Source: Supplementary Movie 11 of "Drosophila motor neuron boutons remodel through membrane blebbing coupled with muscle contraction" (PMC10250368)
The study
The authors film the neuromuscular junctions of semi-dissected, non-anaesthetised third-instar Drosophila larvae, with muscles still able to contract, to study how motor neurons form and reshape synaptic boutons (rounded swellings of the nerve terminal). Newly formed, immature boutons are called ghost boutons.

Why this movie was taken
It is one of the two-channel recordings made to follow membrane and actin together in ghost boutons. The caption says the preparation was not stimulated (at rest). NSyb-Gal4 drives both markers in all neurons. Left panel, labelled Membrane: CD4-GFP, the neuronal membrane. Right panel, labelled F-actin: Lifeact-Ruby, filamentous actin. Both panels are greyscale and show the same field. Live imaging was by spinning disk confocal with a 60x objective at 25 °C; movies were analysed as maximum projections of z-stacks. The printed clock runs from 00:00 to 29:48, read here as min:s, which gives about 12 s per frame over 150 frames. No scale is given. The caption mentions an arrow, but none is visible in the first or last frame.

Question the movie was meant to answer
Do the shape and size of a bouton and its F-actin signal change over time without stimulation, and if so, how do the changes relate in time?

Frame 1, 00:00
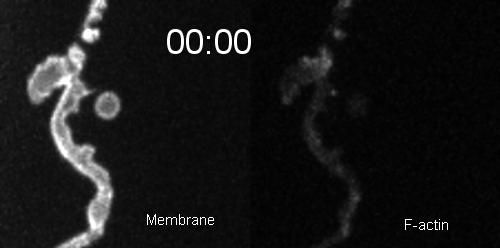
A motor neuron's terminal branch runs over a larval body-wall muscle and swells into boutons, the compartments that release glutamate onto the muscle. As the muscle grows, the neuron keeps its drive matched by adding boutons. New ghost boutons have presynaptic membrane but initially lack a mature postsynaptic apparatus. A bouton's shape should reflect a balance between internal pressure, membrane supply and tension, and the actin cortex beneath the membrane, with muscle contraction able to add outside force. CD4-GFP outlines the neuron and Lifeact-Ruby reports its filamentous actin, so the recording asks whether an unstimulated bouton stays fixed or remodels, and whether actin changes precede or follow shape.

At the start, the terminal carries compartments of very different form. A large, elongated, irregular-edged bouton bulges from one side of the axon branch, with F-actin strongest near its base and patchy along its rim. Opposite, a smooth round bouton shows a clear membrane rim but barely detectable F-actin; its shape suggests a pressure-inflated sphere with little cortical actin, probably a ghost bouton. A thin spike points toward it from the branch, perhaps part of a neck too fine to resolve, though no continuous link is visible. A stubby bud sits further along. One frame cannot show which are changing.

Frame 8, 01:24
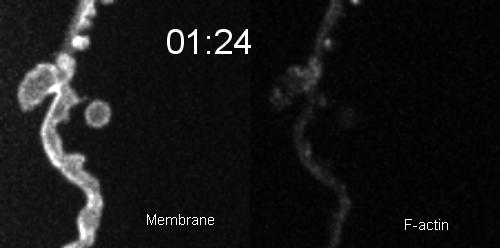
The resting terminal is remodelling its F-actin faster than its overall form. Within the large bouton, actin patches rearrange from frame to frame: the signal stays concentrated toward the base, while separate patches become clearer at the far end by 01:24. This probably reflects local filament assembly and turnover. The bouton's outline fills out slightly and its lower edge becomes less hollow, but the change is too small to say whether actin leads or follows shape. The stubby bud also reshapes its edge, from a knob to a more angular projection, without clearly lengthening, and an actin spot near the spike brightens and then fades.

The round bouton keeps its size, smooth rim and very weak F-actin, so it appears mechanically stable for now. It moves in step with the branch, keeping its distance from the spike; a fine neck or attachment to the same muscle could explain this. The shared displacement is tissue movement or drift, not bouton migration.

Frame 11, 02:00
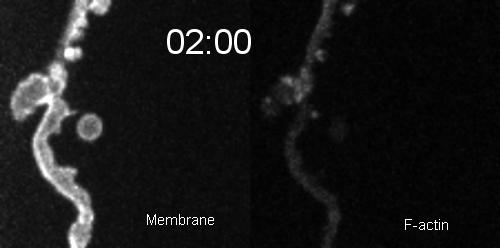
The terminal is at a near steady state in overall form, with remodelling confined to small sites. The stubby bud changes most: its squared outline at 01:24 becomes an overhanging corner by 02:00, blunt rather than pointed, as the lower side recedes. F-actin there stays close to the level of the neighbouring axon, so no actin burst accompanies the change; local membrane tension or sparse, undetected filaments could explain it.

At the spike's base, F-actin forms a compact spot that remains visible from 01:36 to 02:00, so the earlier fading was not a lasting loss. This probably marks a small, continually renewed filament cluster supporting the protrusion, although the spike itself does not clearly lengthen. The large bouton carries F-actin at the base, at the far end and in a focus on the upper rim, while its outline changes little, which suggests that filament turnover need not alter bouton size. The round bouton remains smooth, actin-poor and constant in size as it shifts with the branch.

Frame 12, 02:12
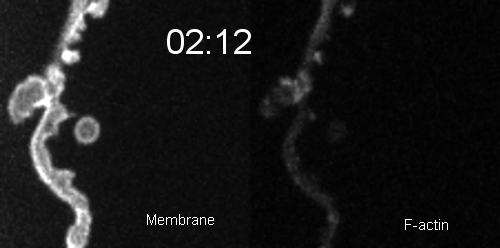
The resting terminal holds its form over these 12 s, with no new bouton, retraction or resolvable change in bouton size. The large bouton, the round bouton and the branch shift together, so the tissue is being displaced, probably by slight muscle movement or drift. The round bouton keeps its diameter and smooth rim through this shift, with only faint F-actin. Its membrane tension and internal pressure therefore seem balanced without a strong actin cortex, though sparse filaments could go undetected.

The large bouton keeps its F-actin concentrated at the base and upper rim, with a weaker signal at the far end. The spike and the actin spot at its base look fainter, but one frame cannot separate filament loss from a change in focus. The stubby bud keeps its blunt, overhanging upper corner. With no clear shape change here, this interval cannot order actin and membrane events.

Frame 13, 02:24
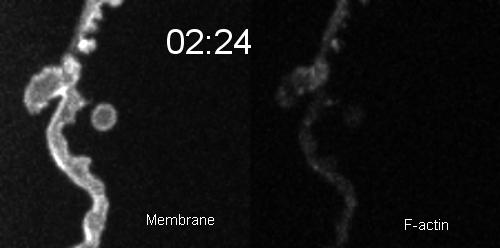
The whole terminal is carried sideways by most of a round-bouton diameter in 12 s, yet its compartments keep their form. The round bouton keeps its diameter and its gap from the branch, so it did not lag, stretch or flatten. If the muscle moved, the bouton is probably tethered to the branch or the muscle surface; if the preparation drifted, the shared motion says nothing about attachment. Its F-actin remains barely above background, so this shift comes with no visible actin response.

At the spike's base, the F-actin spot is as weak as at 02:12 but now elongated along the spike. Filaments may have spread outward along the process, though partial loss or a focus change remains possible. The spike's membrane is dimmer at its tip, which could be slight shortening or a focus change. The stubby bud's overhanging corner is a little rounder without an actin rise, too small a change to count as retraction. The large bouton keeps its basal F-actin and its outline.

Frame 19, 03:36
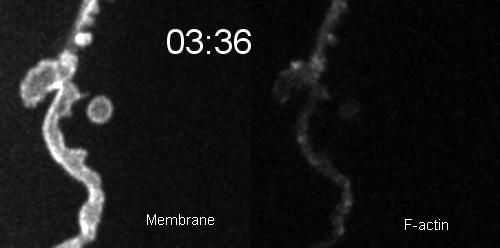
The terminal turns over F-actin within a nearly fixed outline, and two local actin events now have visible timing. At the spike's base, the Lifeact spot brightens to a peak near 02:48, then weakens to a diffuse patch by 03:36. The spike neither lengthens clearly nor collapses as its actin rises and falls, so this looks like a brief burst of filament assembly followed by disassembly or dispersal, not sustained protrusive growth. Its thin tip is visible again from 02:36, which argues against the shortening I considered at 02:24.

In the large bouton, an actin focus returns to the upper rim around 03:00 and persists to 03:36; a similar focus sat there until 02:12 and was gone at 02:24, so this rim site is reused. The broader basal signal becomes less prominent. Local nucleation or filament redistribution could produce this; the membrane there shows no matching bulge or indentation. The round bouton remains smooth, constant in size and actin-poor, and the stubby bud keeps its overhanging corner. On this timescale, actin changes need not be followed by a change in shape.

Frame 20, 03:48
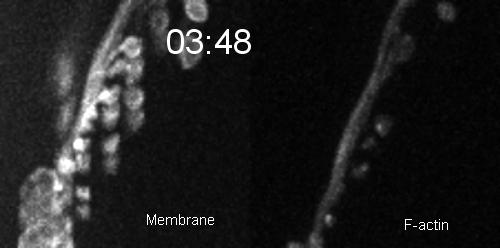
The muscle has probably contracted, dragging the terminal several bouton diameters along its axis and bringing a stretch of axon and boutons that was out of view into the field. "At rest" here means no applied stimulus; the larva is not anaesthetised and its muscles can still shorten. So sudden a displacement is more like contraction than slow drift, although a jolt to the preparation remains possible.

The many new-looking boutons are not a burst of budding: similar shapes recur in stacked series, as expected when boutons move while successive focal planes are collected and then projected together. The large bouton is probably the mass low in the membrane view, also seemingly repeated. The F-actin view shows the axon along a different path, so the two markers cannot be matched point by point here. The round bouton and spike cannot be identified with confidence, so whether this strain reshapes them can be judged only once the terminal settles.

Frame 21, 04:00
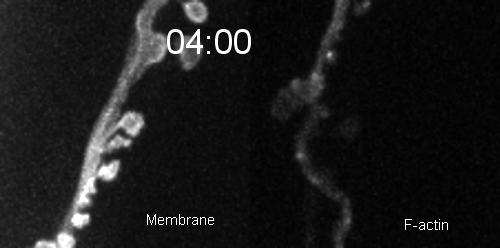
The muscle has probably contracted, held for several seconds and begun to relax, carrying the terminal out and back. The membrane at 04:00 sits almost where F-actin sat at 03:48, while F-actin at 04:00 has already returned toward the earlier view, so the two channels were probably captured in turn, membrane first. Comparing F-actin at 03:48 with membrane at 04:00 therefore gives a usable match.

The repeated boutons resolve into one set along the axon, confirming that they were motion copies, not budding. One rounded bouton sits on a thin neck. Its body holds less F-actin than the axon shaft, apart from one compact focus on its shaft-facing side, brighter than the shaft. Small necked boutons elsewhere on this terminal therefore also keep F-actin in discrete foci.

In the returned F-actin view, the large bouton, a stub of the spike and the faint round bouton reappear in their former arrangement. The round bouton was evidently not torn away, and no strong actin response is visible. Whether its membrane or volume changed must await the next aligned frame.

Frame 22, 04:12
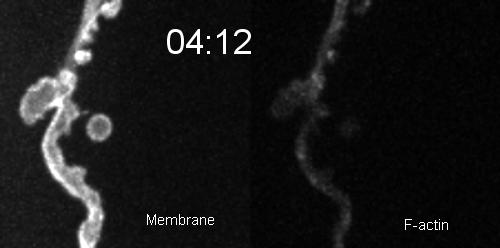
The terminal has come back to its former path with its parts intact, so the displacement caused no lasting deformation that is visible here. The small boutons beside the axon at 04:00 can be matched to those now above the large bouton, and their spacing is almost unchanged. This stretch was therefore carried nearly as a rigid unit, not visibly stretched or compressed. A pull from muscle or body wall elsewhere would explain this better than strong shortening directly beneath these boutons, so my earlier "strain" was probably small locally.

With both markers aligned again, the round bouton's membrane is still smooth and circular, in its usual place beyond the thin spike, with F-actin barely above background. The large bouton and stubby bud also persist. Lifeact in the axon and the large bouton is about as bright as just before the pull, though the large bouton's signal is more diffuse and its rim focus has gone. No actin rise follows the movement within 12 s, though a slower response remains possible.

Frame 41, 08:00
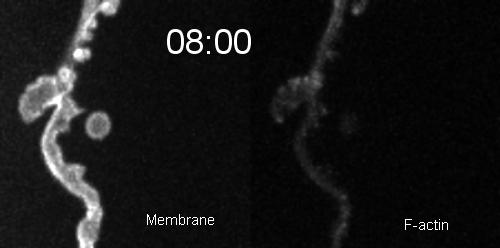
The large bouton is reorganising its F-actin, from a diffuse signal after the displacement to discrete patches along its edge. Foci appear on the upper rim and at the far tip by 06:00. The tip focus is still there at 08:00, when a row of patches also lines the upper rim near the base. The neighbouring axon's Lifeact fades slightly meanwhile, so bleaching or focus alone cannot explain this; local filament assembly or recruitment to the cortex probably does. Over the same minutes the bouton's edge becomes slightly more scalloped, with little change in size. This could be a delayed response to the pull, but similar patches existed before it, so ongoing turnover is at least as likely.

The spike varies between a thin process and a broader, tapered wedge, with a wedge already at 05:00 and again at 08:00. The actin spot at its base is largely absent from 04:24 to 06:24, is bright from 07:00 to 07:36 and weaker by 08:00. A wedge can thus form while the spot is missing, so actin does not clearly lead. The round bouton remains unchanged and actin-poor, with no visible delayed response.

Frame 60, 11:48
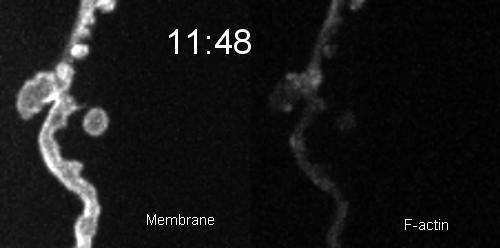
The terminal keeps cycling F-actin at fixed sites while its boutons hold their size. At the spike's base the Lifeact spot is strong at 08:36, nearly lost by 10:00, bright again at 10:36 and diffuse by 11:48, so this looks like a recurrent assembly site rather than a single burst. Over the same minutes the wedge regains a thin tip, already faintly visible at 09:12 and 10:00 while actin is weak, then clearer at 11:12. Actin pulses may help maintain this filopodium-like process, but they do not consistently precede its extension.

In the large bouton, the row of rim patches gives way to foci clustered near the base, with another at the lower edge by 11:48. The outline barely changes, which suggests the cortex is rebuilt locally without a net change in membrane area. A lasting actin spot also appears in the axon's bend from 10:36, so turnover is not confined to boutons. The round bouton stays smooth and actin-poor; the tip points toward it, but no link is resolved.

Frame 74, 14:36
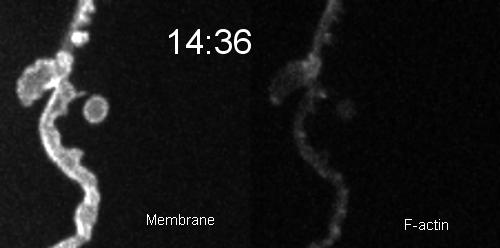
The terminal keeps moving its F-actin between sites inside a nearly fixed membrane outline. In the large bouton, rim foci near the base are prominent at 12:12 and then fade, while a focus at the far tip is clear by 14:12 and still there at 14:36. The tip, an actin site at 06:00 to 08:00 too, is apparently reused; its membrane shows no new bulge. General Lifeact dimming, probably bleaching, cannot explain this local gain.

Around the spike, F-actin resolves into separate spots at 12:48 to 13:12, near its base and at the shoulder below. From 13:24 to 14:00 faint Lifeact also extends out along the spike toward the round bouton. Filaments can therefore enter the process itself, not only its base, and the spike stays thin while they do. By 14:36 a compact spot remains near its base. The axon-bend spot fades between 12:48 and 13:24 and is back at 14:24 to 14:36, so it is another recurrent site.

The round bouton stays smooth, constant in size and actin-poor, still with no resolved link to the spike. The branch's gradual shift carries everything together.

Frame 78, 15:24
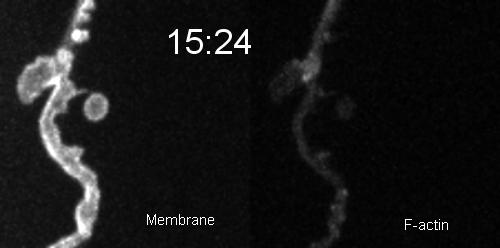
The large bouton shifts its F-actin from its far end to the junction with the axon in under a minute. The far-tip focus is compact at 14:36, weakens through 15:12 and is nearly gone by 15:24. Meanwhile a focus appears at the lower edge of the base by 14:48, forms a short streak at 15:00 and condenses into a bright spot. The two overlap in time, so this is probably separate disassembly and assembly, perhaps drawing on a shared actin pool, and no patch is seen travelling between them. The membrane barely changes at either site, so neither event drives visible growth or constriction.

The spot at the spike's base persists to 15:12 and has dropped by about half at 15:24, while faint Lifeact lies along the spike in both frames, reaching toward the round bouton. The base focus may be spreading outward along the process, as fainter signal did a minute or two earlier; independent assembly there is also possible. The spike keeps its thin tip. The round bouton looks very slightly elongated at 15:24, too little to call a shape change, and stays actin-poor.

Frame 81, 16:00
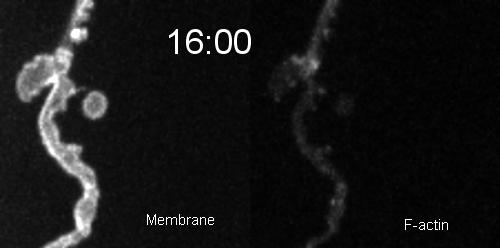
The spike's base regains its F-actin while the terminal is briefly displaced, by up to about half a bouton diameter, at 15:36 to 15:48. The terminal is back by 16:00, so a small muscle twitch is the likeliest cause, weaker than the pull at 03:48. A Lifeact spot is back by 15:36, is compact at 15:48 and still visible at 16:00, consistent with repeated filament assembly at this site. The membrane at the same spot gathers into a small bright knob by 15:48 and keeps it at 16:00. The knob outlasts the movement, so it is not just smear, but the pull could have bunched the membrane as easily as actin could. Beyond the knob the process stays thin, and at 15:36 to 15:48 it reaches or nearly reaches the round bouton's rim. That makes a fine neck more plausible, but continuity is still unresolved.

The round bouton remains slightly oval throughout (length to width about 1.15, against 1.1 at the start), does not change with the displacement and stays actin-poor. In the large bouton, F-actin shifts from the lower basal edge back toward the upper rim near the axon, without a clear change in size.

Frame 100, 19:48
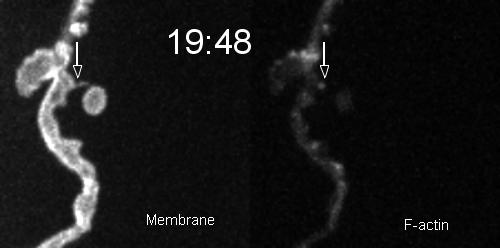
The round bouton now looks joined to the branch by a thin membrane neck, with a small F-actin site at its root. From 16:36 the process arches over and meets or nearly meets the top of the bouton's rim in most views, so my "spike" is better read as a neck than as a free filopodium. A filopodium touching the bouton is still possible, since the join sits at the resolution limit.

At the root, marked by the authors' arrow, Lifeact is compact at 16:36, bright again at 18:00 to 18:24, faint from 19:00 to 19:24 and compact again at 19:48; the arrow tip covers the root around 17:00 to 17:48. The neck persists through the dip at 19:00, so recurrent filament assembly may stabilise it without being needed at every moment. The membrane knob of 16:00 has smoothed into a taper by 16:36 while actin remains, which weakens my idea that actin built it.

The bouton becomes slightly more oval, its length-to-width ratio rising from about 1.16 to 1.22 with almost no loss of projected area, and CD4-GFP within its outline brightens slowly. This may be slow slackening or flattening. It stays actin-poor. The large bouton's F-actin moves among interior and rim foci, ending along the upper rim beside the axon, without clear growth.

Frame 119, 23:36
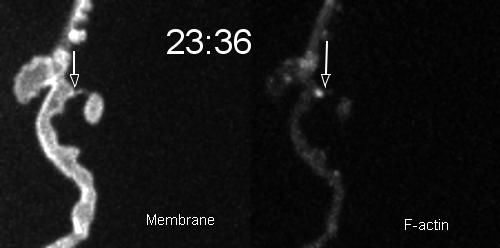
The round bouton narrows into an oval as F-actin builds at the root of its neck and begins to enter the bouton. The root focus flickers until 21:12, briefly bright at 20:00 and weak at 20:36 to 20:48. From 21:24 it stays strong, at first no brighter than earlier bursts but longer lasting, and at 23:12 it peaks at about twice their level while the neighbouring axon barely changes. The bouton narrows only slightly until 22:12, then loses about a sixth of its width and of its projected area by 23:36, lengthening slightly. The sustained root signal thus leads the fast narrowing by about a minute, but its peak comes after most of it; one sequence cannot show cause.

At 22:36 to 22:48, during the fastest narrowing, faint Lifeact traces the neck into the bouton's shoulder. By 23:36 F-actin signal in the bouton is roughly 40% higher than at 20:00, more than its smaller area alone would give. Actin entry and narrowing therefore overlap in time, and a new internal cortex becomes possible.

The smaller projected area suggests deflation, perhaps with cytoplasm draining through the neck. Rotation or flattening in depth could look the same. The large bouton again shuffles actin foci without clear growth.

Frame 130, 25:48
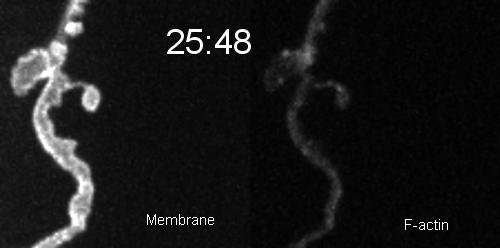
The neuron's F-actin shifts from the neck root into the round bouton as the bouton keeps shrinking. The root spot, bright at 23:36, is down to about a quarter by 24:12. Lifeact traces the neck again at 24:00, as it briefly did at 22:36 to 22:48. By 24:24 a focus sits where the neck joins the bouton, and by 24:48 signal lies along the bouton's upper rim. The neck then shows almost no Lifeact until 25:24 while the bouton stays bright; by 25:48 F-actin runs almost continuously through it, which makes a true neck much likelier than a touching filopodium. This could be flow of filaments or successive local assembly; 12 s sampling cannot separate them.

The bouton's Lifeact rises by more than half over these two minutes, as its projected area falls by a little over a tenth. It keeps its length to about 25:00 while tapering at its free end, then shortens by about a tenth by 25:48, becoming smaller and rounder. Shortening without much renewed widening favours real volume loss over simple rotation, though depth remains unmeasured. The bouton was narrowing before this larger influx, so actin entry accompanies shrinkage rather than clearly starting it. A contracting cortex is plausible: in other cells, blebs are thought to shrink as a reformed cortex draws the membrane back (PMC4632591).

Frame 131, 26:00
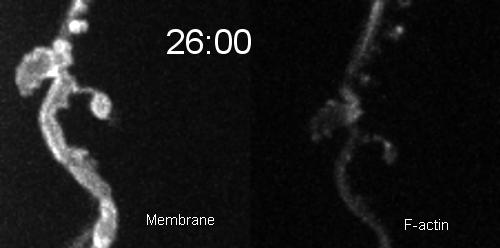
The muscle has probably contracted again, carrying the terminal by more than two bouton widths within one 12 s step. The membrane has shifted only slightly at 26:00, with the stubby bud smeared and its edge doubled, whereas F-actin, apparently captured later as at 03:48, sits much farther along. Movement therefore seems to have begun during the membrane stack, and the bud's altered edge is not remodelling. The small F-actin-bearing boutons beside the axon are existing ones brought into view, as before, not new buds.

The round bouton travels with the branch, and Lifeact still traces an arched neck of similar reach, with a focus where it enters the bouton. The actin-lined connection therefore survives the pull without obvious stretching, which further supports a true neck. The bouton remains small in the membrane view; its slightly greater width is within motion blur, so neither reinflation nor further shrinkage can be claimed. Since actin accumulation and shrinkage were under way before this jolt, this contraction did not trigger them.

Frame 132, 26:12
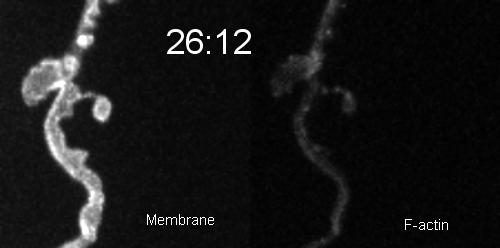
The terminal has largely come back from the pull with its connections intact, so the displacement left no visible lasting deformation. Membrane and F-actin lie nearly in register again, with a small remaining offset that suggests the tissue is still settling. The stubby bud has recovered a single, sharp overhanging corner, which confirms that its doubled edge at 26:00 was motion.

The round bouton is still a small oval, about a tenth narrower than at 26:00 and nearly the same length. Its apparent widening was therefore probably blur, and the bouton has not reinflated. Lifeact still traces the arched neck and continues down the bouton's outer side, while the neck's root is only weakly marked. The filaments thus remain where they had accumulated before the jolt, consistent with an actin cortex holding the bouton in its reduced form, although no further shrinkage can be claimed from one step. The large bouton keeps its outline, with F-actin strongest at its junction with the axon.

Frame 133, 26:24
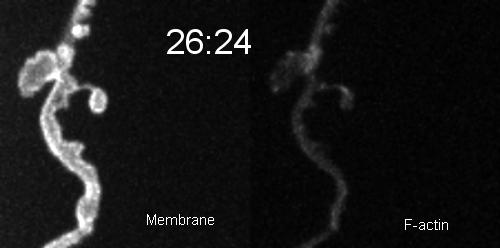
The terminal finishes settling, and the shrunken round bouton stays joined to the branch by an actin-lined neck. Membrane and F-actin are now almost in register, so the offset at 26:12 was residual movement between the two captures.

CD4-GFP shows the neck as a smooth, nearly unbroken arch from the branch to the bouton's shoulder, where at 26:12 it was faint and beaded. Motion probably broke up its appearance then, rather than the neck itself pinching and rejoining. Lifeact follows the same arch, is strongest where it enters the bouton, and continues down the bouton's outer side. That match makes a continuous membrane tube containing filaments the best reading.

The bouton keeps its width, and its length differs too little to count as further shrinkage. It has not reinflated, so the volume loss, if real, has paused while cortical actin persists. The large bouton's upper rim is more notched, without a matching strong actin focus, possibly residual settling.

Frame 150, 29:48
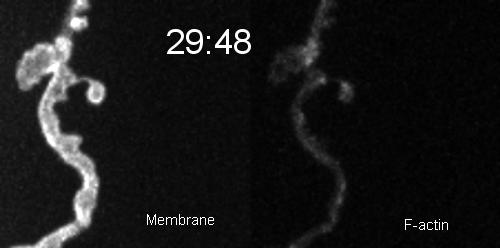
The round bouton gains still more F-actin after most of its shrinkage is over, and does not refill. Its Lifeact rises by about 40% between 26:24 and 27:00 and then holds to the end, while its width stays constant and its length falls by at most a tenth, leaving it slightly rounder. This late, lasting signal fits a cortex that holds the smaller shape, though it could also be a consequence of shrinkage.

The neck's Lifeact is thin at 27:36 to 28:00, when the bouton is brightest. From 28:24 to 29:12 F-actin brightens at the root and the adjoining branch and traces the whole arch. By 29:48 it is split between the neck root and the bouton, with little signal between. CD4-GFP shows the neck throughout, so the tube does not need continuous detectable filaments, as the earlier root dips suggested.

The large bouton again shuffles foci without a size change. Across this unstimulated recording, actin turnover usually left shape alone; once, a prolonged build-up at the neck root and entry of actin into the bouton went together with shrinkage, an association that does not establish cause.

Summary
A motor neuron terminal holds its boutons in shape through a balance of membrane supply, internal pressure, cortical actin and outside force. Here most of the terminal kept its form for 30 minutes while its F-actin turned over within minutes. In the large bouton, foci moved among rim, tip and base while its projected area changed by only about 3%. Sudden displacements, probably muscle contractions, carried the terminal at 03:48 and 26:00, and slightly at 15:36, with no lasting deformation visible.

The round bouton, probably a ghost bouton, began smooth, nearly circular and actin-poor, and drifted slowly toward an oval over 20 minutes. A thin process, first read as a spike, proved from 16:36 onward to be most likely its neck. F-actin stayed bright at the neck's root from 21:24, the bouton narrowed quickly from about 22:12, and Lifeact traced the neck into it at 22:36. The root signal peaked at 23:12. From 24:00 F-actin moved strongly through the neck into the bouton, which was clearly smaller by 25:48. Its F-actin rose further by 27:00, and it had not refilled by 29:48.

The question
Partly. The movie clearly shows that a bouton can change shape and shrink without applied stimulation, and that F-actin changes too: compare 00:00, 23:36 and 29:48. Between the first and last of these, the round bouton lost roughly 30–40% of its projected area, depending on where its edge is drawn, while its Lifeact signal rose about fourfold. About half of the area loss had happened by 23:36, mostly by narrowing. A further fifth came at 24:24–25:48, as actin filled the bouton.

Sustained actin at the neck root preceded the fast narrowing by about a minute, but its peak came later, and actin entered the bouton while it narrowed. The changes are best called concurrent. Root bursts of similar brightness, but shorter, passed without shape change (08:48, 10:36). This is one bouton, without volume measurements or an actin perturbation, so cause is not shown.

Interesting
The neck persisted when its F-actin was weak or interrupted (19:12, 25:12, 29:48). Membrane tension, microtubules or undetected filaments may maintain it. I am fairly confident of the persistence, not of the mechanism. Acute latrunculin treatment during imaging, with a microtubule marker, would test it.

CD4-GFP inside the round bouton's outline brightened by about a fifth relative to the axon by 21:00, before the fast narrowing, and kept rising. The bouton may first have flattened, or membrane may have folded or been internalised as cytoplasm left faster than surface area. Confidence in the mechanism is low. A cytosolic dye, an endocytic marker and full z-stacks, or electron microscopy, could separate these.

The large bouton rebuilt its actin throughout without shrinking, whereas the round bouton gained lasting F-actin only late. Maturity or postsynaptic anchoring may determine whether actin can reshape a bouton. In the paper's second unstimulated remodelling movie, a bouton carrying actin foci on its stalk side also shrinks while its actin-poor outer neighbour stays inflated, so the behaviour is not unique to this bouton. Postsynaptic Dlg staining after imaging, across many boutons, would test the maturity idea.

